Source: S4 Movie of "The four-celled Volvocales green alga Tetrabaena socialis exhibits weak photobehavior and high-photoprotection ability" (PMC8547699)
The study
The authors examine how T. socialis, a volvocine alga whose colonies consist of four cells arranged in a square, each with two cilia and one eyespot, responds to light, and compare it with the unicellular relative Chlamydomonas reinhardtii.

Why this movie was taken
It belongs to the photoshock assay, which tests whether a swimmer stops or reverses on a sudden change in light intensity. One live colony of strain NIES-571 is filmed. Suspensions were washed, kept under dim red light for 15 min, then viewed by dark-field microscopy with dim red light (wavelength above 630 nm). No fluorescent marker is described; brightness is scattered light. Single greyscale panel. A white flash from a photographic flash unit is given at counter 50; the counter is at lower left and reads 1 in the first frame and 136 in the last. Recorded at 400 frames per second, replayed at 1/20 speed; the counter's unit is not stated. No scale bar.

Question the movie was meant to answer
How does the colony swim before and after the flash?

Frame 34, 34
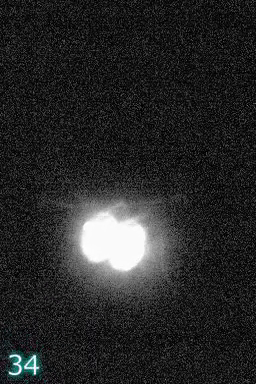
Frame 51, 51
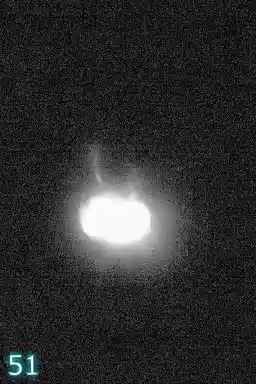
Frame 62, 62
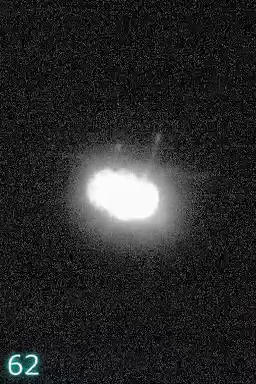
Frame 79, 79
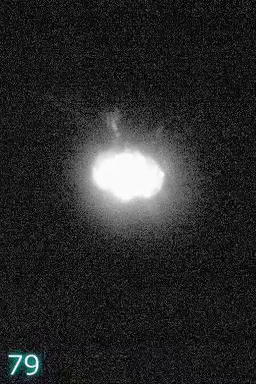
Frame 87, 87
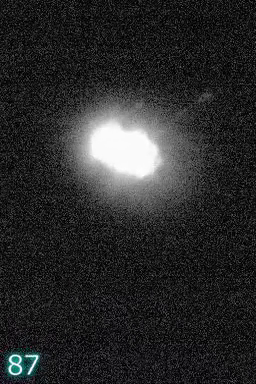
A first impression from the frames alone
The flanks appear to fall out of step across the flash. Frames: at 47, just before the flash, one long cilium near each flank reaches forward, nearly together. After the flash one sweeps at once (leaning at 51, outward at 55, almost across the anterior face by 58). On the other flank only a blur is seen at 51, a short stub at 55 and an upright cilium at 58-62; its clear outward sweep comes only at about 66-73. The flanks therefore go from roughly in phase to about half a cycle apart. Knowledge: in Chlamydomonas, light and small calcium changes can alter the balance between cilia without a full waveform reversal. Inference: the flash may have delayed or reset the cilia of one side, a sub-threshold response missed if only stopping or reversal is scored. Alternatives: the second cilium made a hidden stroke between 48 and 55, the later one belongs to another cell, or the phase would have drifted anyway.

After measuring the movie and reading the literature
Flash did not knock the cilia out of step
In one film of a four-celled alga, two cilia that seemed to fall out of step after a light flash were already moving in opposite directions just before it, and both then beat at similar intervals, so the film gives no sign that the flash delayed one side.

The test this claim needs, flashed against unflashed colonies, cannot be run: there is one colony, one flash and no comparable film. What can be asked is whether this film shows what the first reader inferred. It does not.

A Tetrabaena colony rows with up to eight cilia (Fig 1), and a side view shows the few near the image plane. From stills, the reader saw two upright cilia at frame 47, a flash at 50, the left sweeping at once and the right seeming to wait until 66-73. Those poses are real.

The frames between change their meaning. From 47 to 49 the right cilium's reach above the body falls from 47 to 38 to 18 pixels, while the left rises from 27 to 45; enlarged frames show the right one bending. Frame 49 has a slightly raised background, so flash light may touch it, but 48 does not. They crossed at 47; they were not in step.

Tip distance then gives timings. The left follows the right in 4 of 4 paired events, by 4.3 frames before the flash, 7.0 across it, and 5.6 and 6.9 after. The interval between collapses across the flash is 24.6 frames on the right and 24.5 on the left, so neither side was held back relative to the other. Cross-correlation gives a lag of 7 frames in 38-59 and 8 in 51-87.

Several measurements weaken this. Only one lag lies wholly before the flash, and at a looser threshold it shrinks to 0.4 frames (the later ones to 3-4.5). One beat earlier the flanks rise almost together. The lag may grow by 1-3 frames. The right cilium's next collapse interval is only 13.5 frames. So the lag should be called variable, not fixed, and a small drift is possible. That the stub at 51-57 is a stroke seen nearly end-on is inferred; codec smoothing and saturated frame 50 limit detail.

The body's surge and rocking continue with no skipped cycle. The same kind of tracking does show the reversal of a flashed Chlamydomonas.

The paper says this colony did not change its swimming, plots only trajectories (Fig 3), and found no photoreceptor current (Fig 4). Phase between cilia was not found in it. The nearest known work is on Chlamydomonas, where steady lags, slips and drifts need no stimulus; a variable lag between two cilia here would be ordinary.

Conclusion: a flash-induced split is not supported in this one colony (0.85). A slight timing effect, including shorter rocking intervals later, is neither shown nor excluded.

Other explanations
(1) Flash delayed or reset the right side. For: clear in-plane right sweep comes about 15 frames after the left; post-flash lags are 1-3 frames longer than the one pre-flash lag (all thresholds, 1.2 and 1.4 alike). Against: shortening began at 48; right intervals no longer than left; no photoreceptor current in Fig 4. 0.04.
(2) Spontaneous drift in phase, unrelated to light. For: near-synchrony at about 22-30, then lags of about 4 to 7 frames; drift and slips are known in Chlamydomonas. Against: mostly within reading error of 1-2 frames. 0.07 as a sufficient account on its own; it may coexist with the best explanation.
(3) A different cell's cilium at 58-73. For: up to eight cilia (Fig 1C) and volvocine spinning. Against: smooth path from stub to sweep. 0.04; it would also remove the claim.
(4) Glare or codec loss made the stub. Contributory at 50-57, but shortening shows at 48 and the left cilium stays clear.

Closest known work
Nearest: PMC3973360 (opened, passages): Chlamydomonas cis flagellum lags trans in steady beating, and slips and drifts occur without stimulus with slight body rocking. Same: a lag between cilia that needs no stimulus. Differs: two flagella of one pipette-held cell, thousands of beats.
PMC8547699 (source, opened, passages): same film, no change in swimming; no phase measured.
PMC7616084 (opened, passages): Gonium flagella near 15 Hz slow after a light step, response times 0.1-0.4 s; a real light response, not a phase reset.
PMC4528573 (opened, passages): recurrent phase defects between Volvox cells, no flash.
PMC4113993 (abstract only): hydrodynamic synchrony of separate Volvox cells.
Left as new: only a rough lag between two cilia in one T. socialis colony, too little to count as a finding.

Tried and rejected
Cannot be run: unflashed or repeated colonies; flash at other beat phases; eyespot side (body saturated). Looser tip thresholds (below 1.2) hit noise at the 95 px limit. A whole-movie tip count fails outside about 38-87: many missing frames and several cilia per sector, so no null distribution of lag was obtained. Sweep listing by eye was dropped after about frame 85 for lack of secure identity. My first draft gave the right cycle as 19-23 frames and the lag as 4-7 without the threshold dependence; a check widens both. Positive control for body tracking: in S3 the flash is file frame 75 and x rises to 327.7 at frame 101, then falls to 244.7 by 291. S5 runs at about 30 frames per second and cannot resolve beats near 16 Hz.

